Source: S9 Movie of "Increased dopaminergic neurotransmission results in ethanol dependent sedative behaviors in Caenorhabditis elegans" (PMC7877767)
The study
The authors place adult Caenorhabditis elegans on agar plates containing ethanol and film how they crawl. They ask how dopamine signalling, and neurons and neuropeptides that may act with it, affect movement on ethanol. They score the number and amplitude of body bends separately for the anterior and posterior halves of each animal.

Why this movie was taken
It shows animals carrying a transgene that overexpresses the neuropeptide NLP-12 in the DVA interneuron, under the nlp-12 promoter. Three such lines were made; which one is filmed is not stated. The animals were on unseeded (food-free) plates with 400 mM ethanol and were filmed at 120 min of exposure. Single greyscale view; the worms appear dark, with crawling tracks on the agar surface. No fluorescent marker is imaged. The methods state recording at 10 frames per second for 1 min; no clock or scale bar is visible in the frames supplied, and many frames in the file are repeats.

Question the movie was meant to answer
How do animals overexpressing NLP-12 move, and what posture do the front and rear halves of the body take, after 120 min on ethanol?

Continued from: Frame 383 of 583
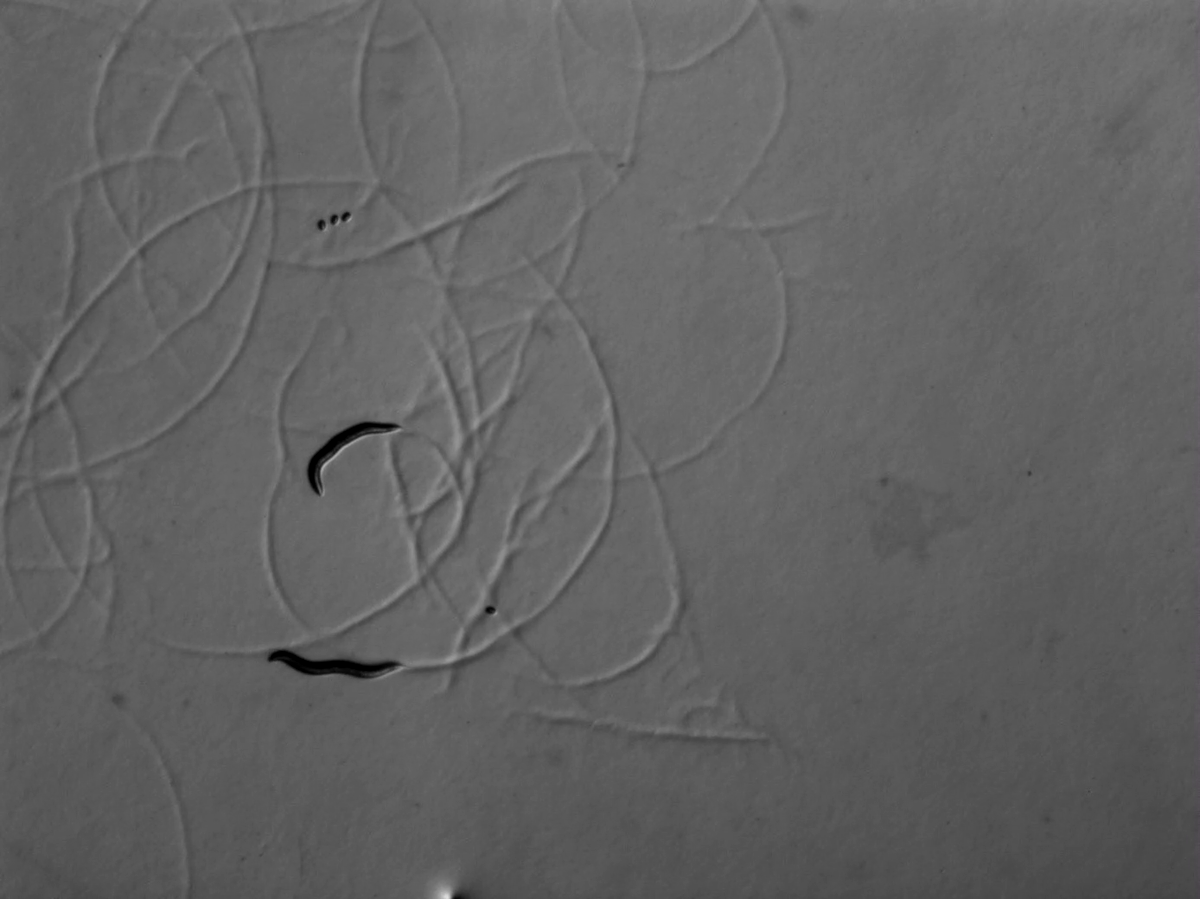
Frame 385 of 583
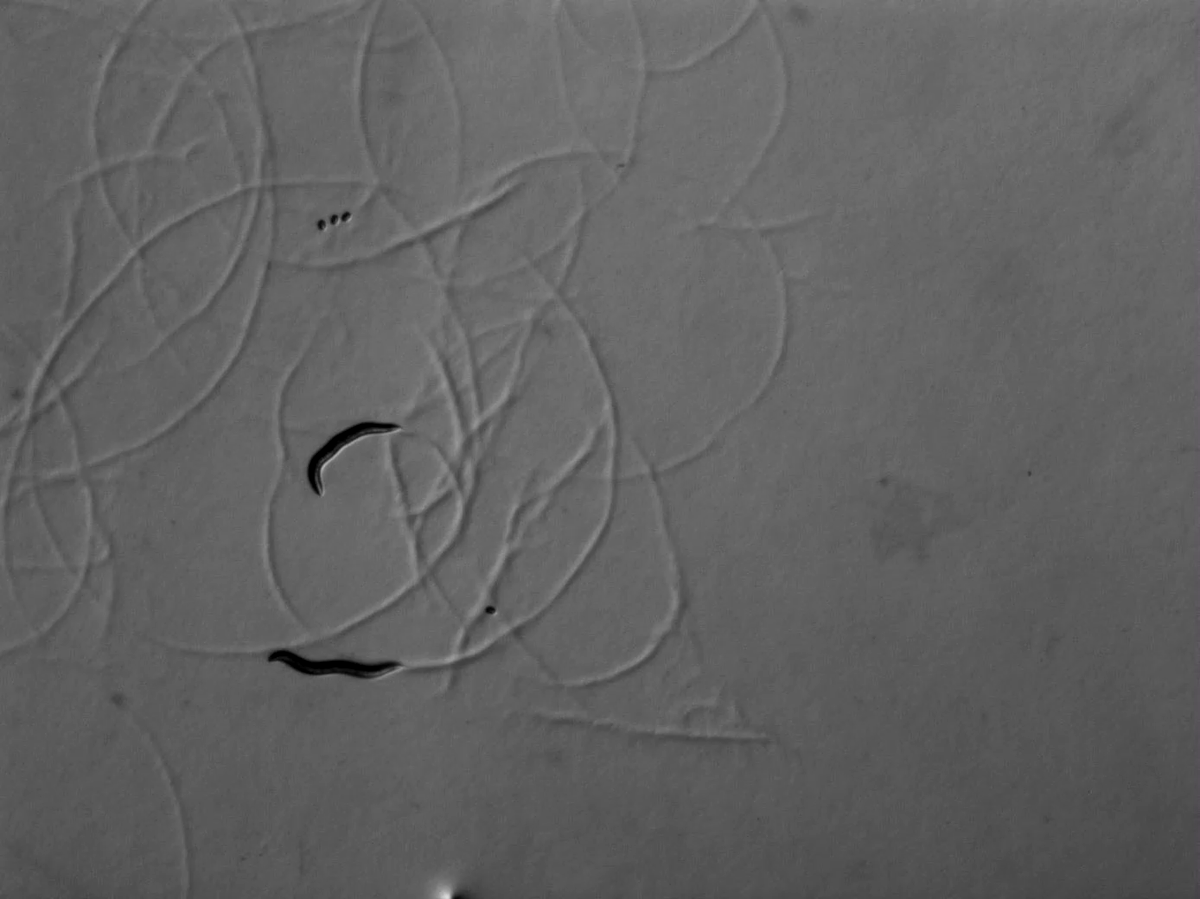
Neither worm visibly changes posture or position over these three frames, so no bend starts, passes backward or fades. The lower animal keeps its newly turned head tip, the crest just behind it and the posterior trough near the tail; the upper keeps its front bend and rear arc.

Both animals hold still together in a file with many repeated frames, so the lower worm cannot be said to have paused, and the upper worm's head pause, which was real while its neighbour moved, cannot be said to have lengthened. The interval adds nothing on ethanol or excess NLP-12. What remains open is whether the lower worm's posterior trough runs off the tail, as the crest ahead of it did, and whether the upper worm's next head bend again falls on the same side.

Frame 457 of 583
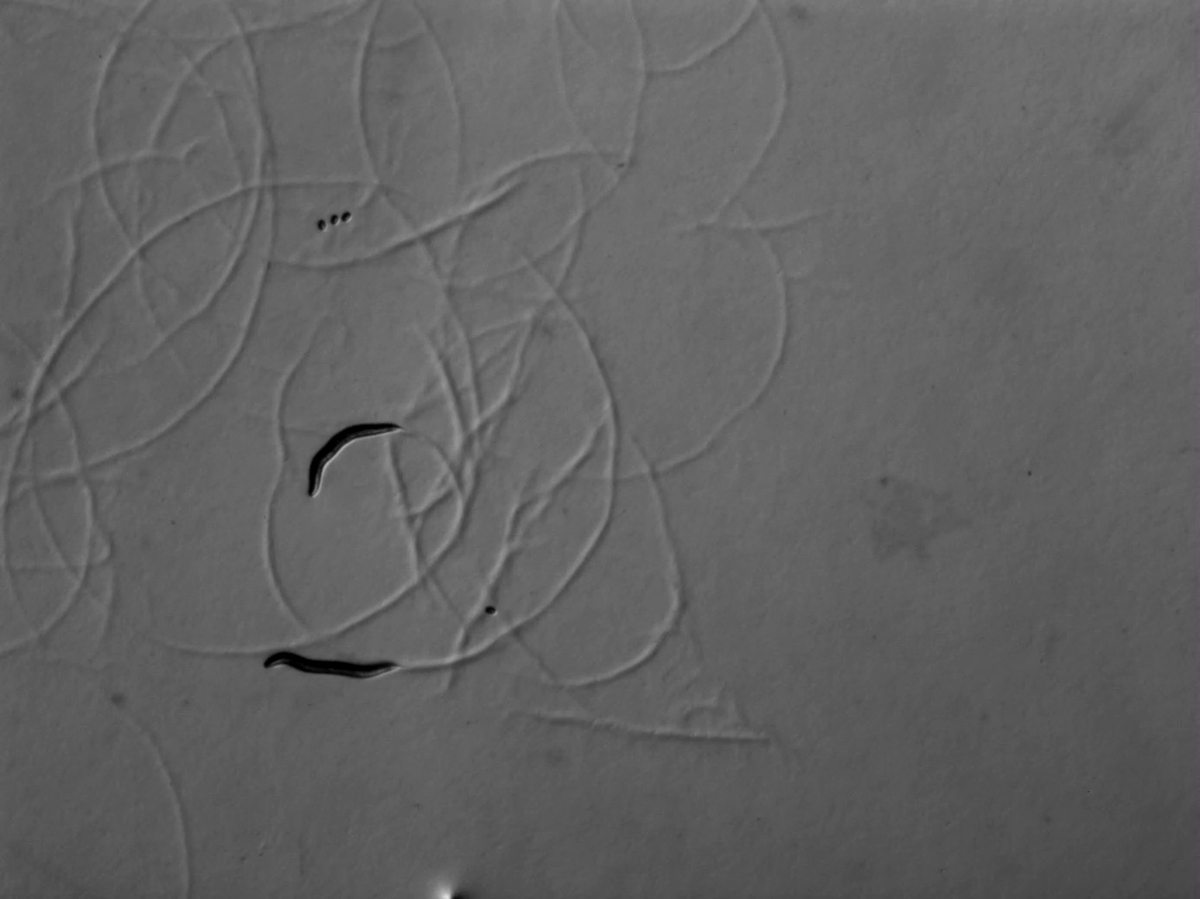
The lower worm completes a full head-bend cycle and passes another bend from its neck to its rear, but at reduced depth. Its hooked head straightens and reaches forward, lifts to the other side by mid-interval, then turns back over and firms into a hook with a crest just behind. The old posterior trough runs back toward the tail and fades. The trough behind the neck then takes its place, reaching about seven-tenths of the way back with most of its depth, while the crest between them dwindles to almost nothing, so the rear looks like one long, shallow curve. Head and tail gain only a few hundredths of a body length although that bend moves back over the agar by about a third of one, so nearly all of this cycle slips.

The upper worm's head pause ends slowly: its inward-curved head straightens, then its tip turns slightly outward, leaving a corner behind it while the tail stays put and the rear arc moves toward the tail and weakens. That opposite swing shows that its head circuit can still alternate, probably with shallow, slow switching. Excess NLP-12 does not guarantee deep bends on ethanol, and ethanol alone is unlikely to explain such slow movement, since the wild-type worm filmed at this dose crawls freely.

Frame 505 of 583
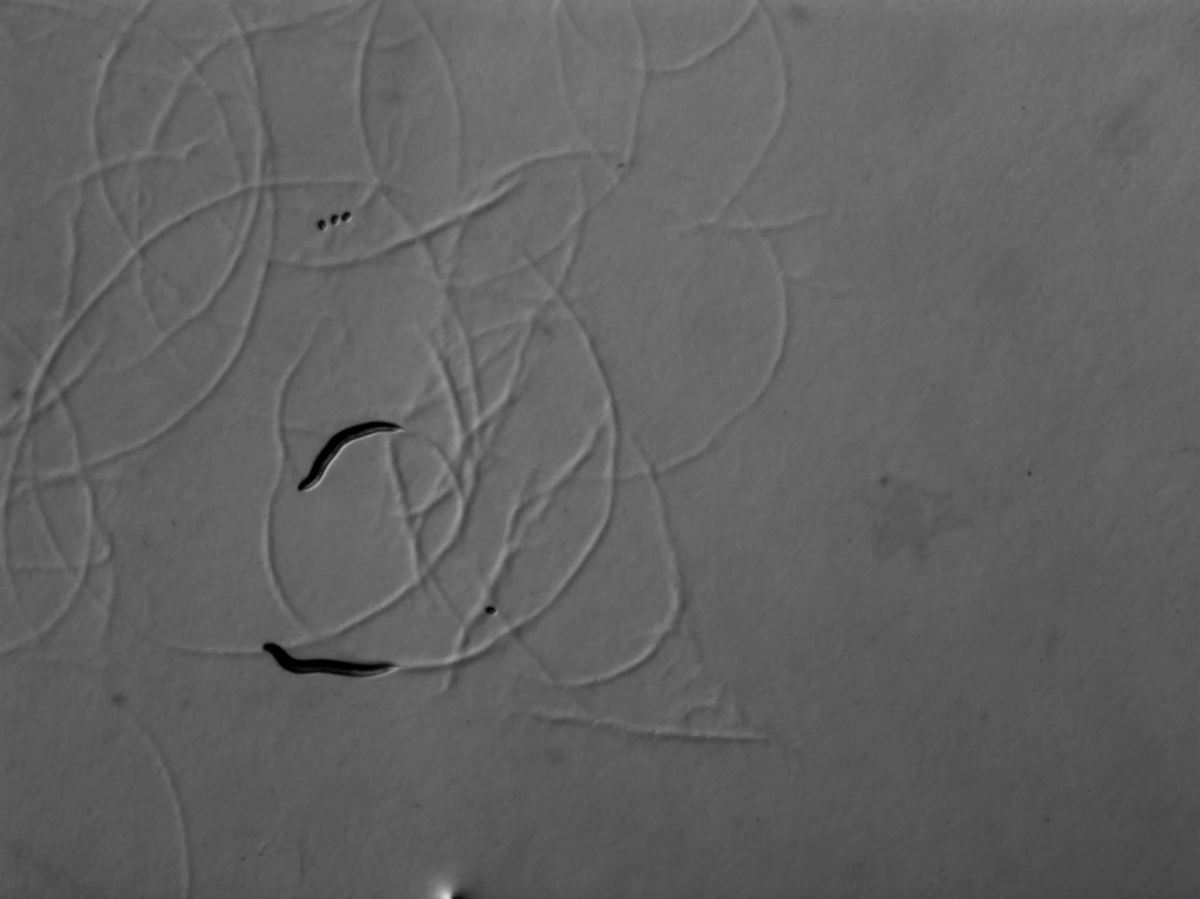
The lower worm's head circuit runs another alternation while its rear half takes up almost none of it. The hooked head unhooks and straightens early, rises to the opposite side by mid-interval and deepens there, and only in the last frames does its tip begin to turn back. The crest behind the former hook travels to mid-body but loses most of its depth on the way, and a new bend forms behind the raised head. The rear stays in one long, shallow curve with the tail almost fixed, so this bending yields almost no travel.

The upper worm develops its tentative outward head turn into a clear counter-bend during the first half, then largely holds it as the corner behind softens into a smoother arc. This gives the front an S shape like that at frame 125, so the idea of a fixed one-sided bias should be dropped.

Both head circuits can therefore drive either side, and the loss of bend depth toward the rear better explains the poor progress. Excess NLP-12 together with ethanol is a plausible cause, because wild type filmed on the same ethanol keeps deep bends to the tail, but this movie cannot show how the two combine.

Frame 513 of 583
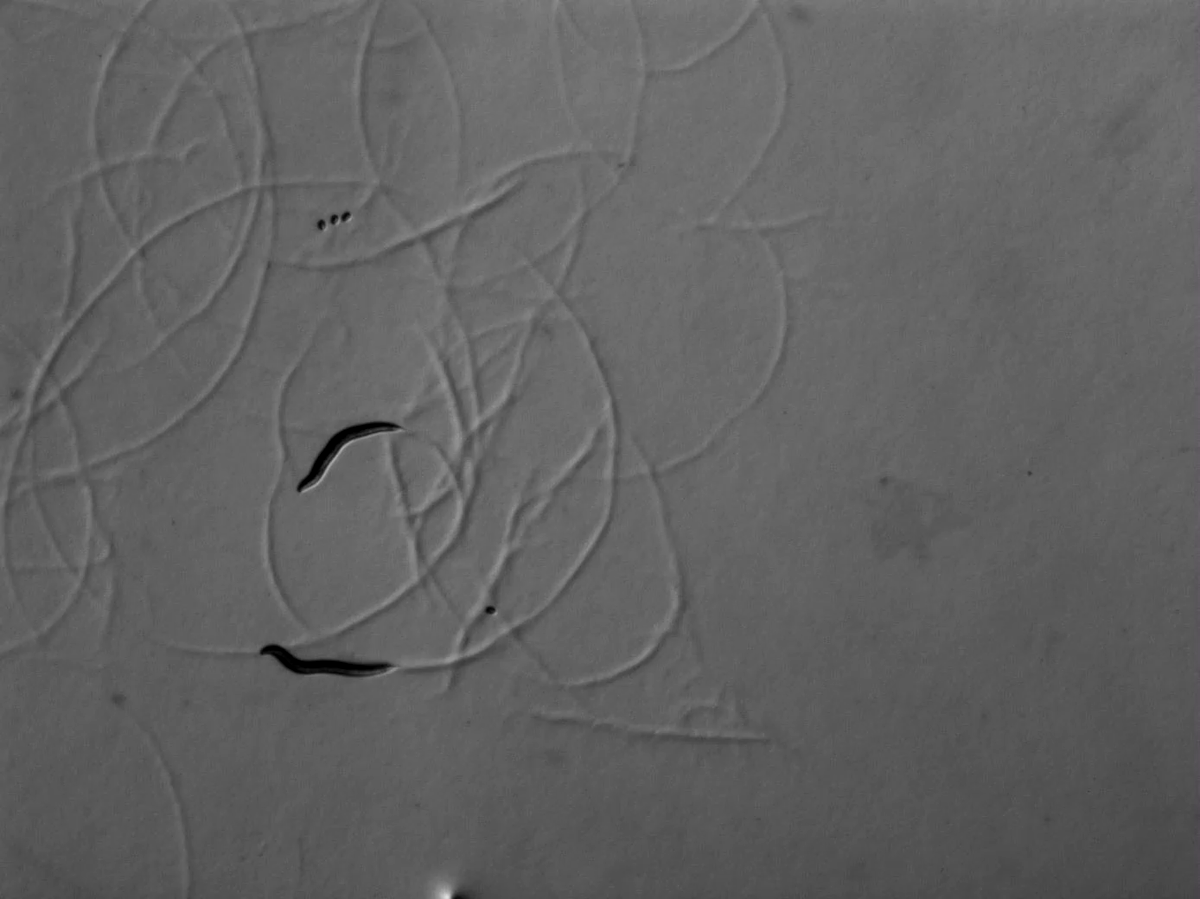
The lower worm switches its head muscles from one side to the other, completing the reversal that had only begun at frame 505. Its raised head tip turns over steadily and ends as a small hook, while the bend it leaves becomes a rounded crest just behind the tip. The neck bend behind that changes little, and the rear keeps its long, shallow curve with the tail almost fixed, so the new bend is still confined to the front.

The upper worm's head tip turns slightly back inward, so its held counter-bend is probably starting to release; its rear arc and tail do not change.

Tip-first turning in the lower worm fits a head oscillator that leads the body, with the muscles just behind still holding the previous phase. Whether this crest reaches the posterior half will test recruitment again. The brief interval does not separate ethanol's effect from that of excess NLP-12.

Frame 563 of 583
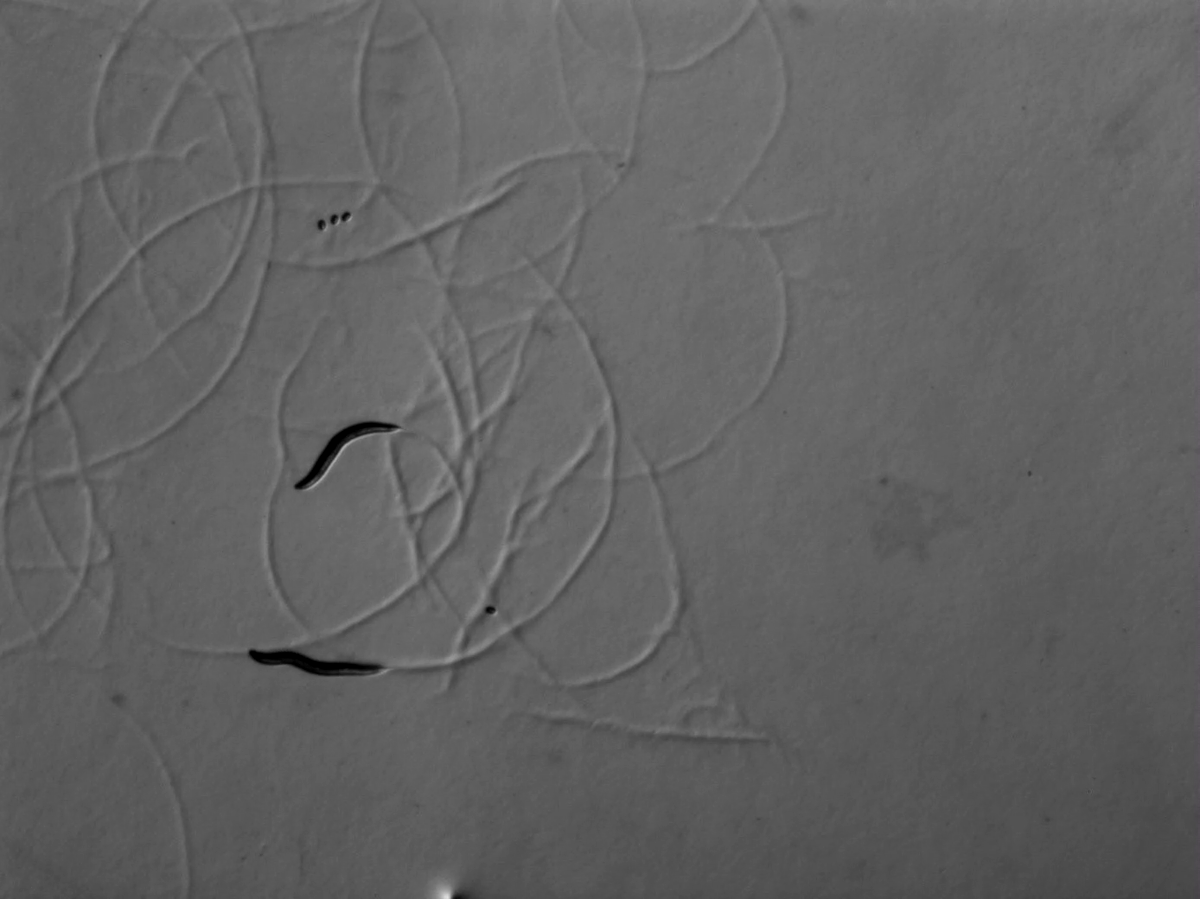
The lower worm passes its new head bend to the anterior third of the body by the end of this interval, so the recruitment test from my last note is not yet decided. Its head hook deepens for about the first third of the interval, then opens quickly as the head reaches forward, and by the end the tip lifts slightly to the opposite side. The crest left by the hook moves back and loses half its depth. The opposite bend ahead of it reaches mid-body, also at half depth, while the shallow trough long parked near the tail nearly flattens out. Head and tail advance by about a twelfth and a sixteenth of a body length, so anterior bending gives some thrust while the rear is probably mostly drawn along behind.

The upper worm's head tip turns slightly outward again, keeping its S-shaped front, so the release I suspected at frame 513 did not follow through; its tail barely moves.

Head switching thus persists and bends keep travelling, but they become shallower with distance. In the wild-type film on the same ethanol the posterior bends stay deep, so ethanol alone is a poor explanation; excess NLP-12 combined with ethanol fits better.

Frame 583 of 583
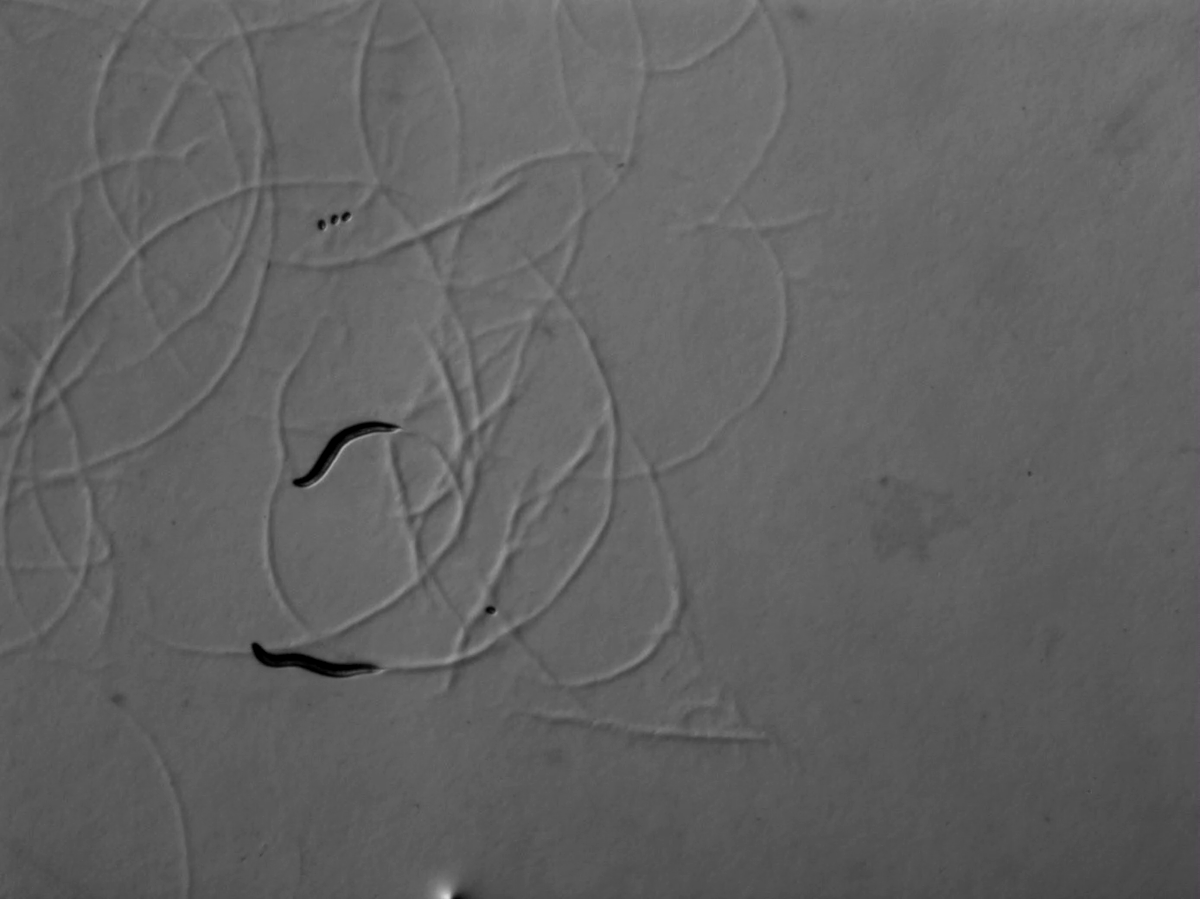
Both worms end the movie with their head circuits still active: each deepens an outward head bend. The lower worm's slight head lift grows steadily into a firm upward hook, with a dip forming just behind it. The crest left by the previous bend moves a little further back and flattens. The opposite bend ahead of it travels from mid-body into the rear third without losing depth, so the rear half becomes a shallow trough rather than lying nearly straight. Posterior muscles therefore do take up the wave, but shallowly: the tail draws in by about a thirtieth of a body length while the head lifts. The upper worm's head tip curls a little further outward, extending its S shape, while its rear arc and tail hold still.

Over the movie, these NLP-12-overexpressing animals keep switching head bends after 120 min on ethanol, and the bends travel back but are shallow and slip, so crawling is slow. The wild-type worm filmed on the same ethanol crawls several times further with deep rear bends, so excess NLP-12 probably worsens, rather than protects, movement on ethanol. Without the same animals off ethanol, what the transgene does by itself cannot be judged here.

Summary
A worm crawls when its head motor neurons start alternating dorsal–ventral bends and stretch-sensitive motor neurons pass them toward the tail. In other work, DVA senses stretch and releases NLP-12, which can enhance acetylcholine signalling to muscle, and NLP-12 overexpression without ethanol deepens body bends about threefold [PMC4148232].

Both NLP-12-overexpressing adults kept bending their heads (583 frames, nominally about 1 min, though repeats make timing uncertain). The lower worm's head alternated throughout, about seven cycles, and its bends travelled tailward but usually lost more than half their depth by mid-body. They were deepest in the rear at frames 291–355, when the worm also gained ground fastest (257–317). Bends slipped back over the agar, so it advanced only about half a body length overall.

The upper worm moved about an eighth of a body length and reversed its head bend only three times (near frames 100, 220 and 470). Its head nearly stopped around 171–201, 355–383 and 513–563 while its neighbour moved, and resumed each time. Its rear arc was not fixed: it repeatedly crept toward the tail and re-formed.

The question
After 120 min on ethanol these animals move slowly and, in one case, with pauses, but are not paralysed. The front half bends repeatedly, with hooks, counter-bends and S shapes (frames 69, 125, 237, 513, 583). The lower worm's rear is usually nearly straight or shallowly curved (69, 129, 257, 505), about half as bent as its front, with clearer bends at 317–383. The upper worm's rear keeps one shallow arc for most of the film.

The study's companion films give the comparison. Wild type on the same ethanol crawls about three body lengths, with front bends about twice and rear bends about two to three times as deep as here. *dop-2* mutants, and wild type given dopamine or the cholinesterase inhibitor aldicarb before or with ethanol, move about 0.2 to 0.5 body lengths with shallow rears, much like these animals. Ethanol alone is therefore unlikely to explain the pattern; excess NLP-12 together with ethanol probably does. One or two animals per film, and no NLP-12 overexpressor off ethanol, leave open what the transgene does by itself.

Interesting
1. The two worms differ about fourfold in travel, and only the upper one shows clear separate pauses. Transgene expression, ethanol uptake or age could differ. I am confident of the difference, not its cause. Tracking many animals with an NLP-12 reporter and measured internal ethanol would test this.

2. Bends reach the rear but arrive shallow and slip. The likeness to aldicarb-treated wild type suggests that too much acetylcholine signalling, with ethanol, may stop the two sides of the body wall alternating fully. I am fairly confident of the loss of depth and unsure of the mechanism. Calcium imaging of dorsal and ventral muscle along the body, on and off ethanol, would test it; so would lowering acetylcholine release in the overexpressor.

3. NLP-12 overexpression makes worms loopy without ethanol in other work, yet here bends are shallower than in wild type on ethanol. Ethanol may turn the peptide's effect around, or this transgene may differ from the published one. Confidence is low. Filming this same line with and without ethanol, and removing the receptors CKR-1 and CKR-2, would separate these.

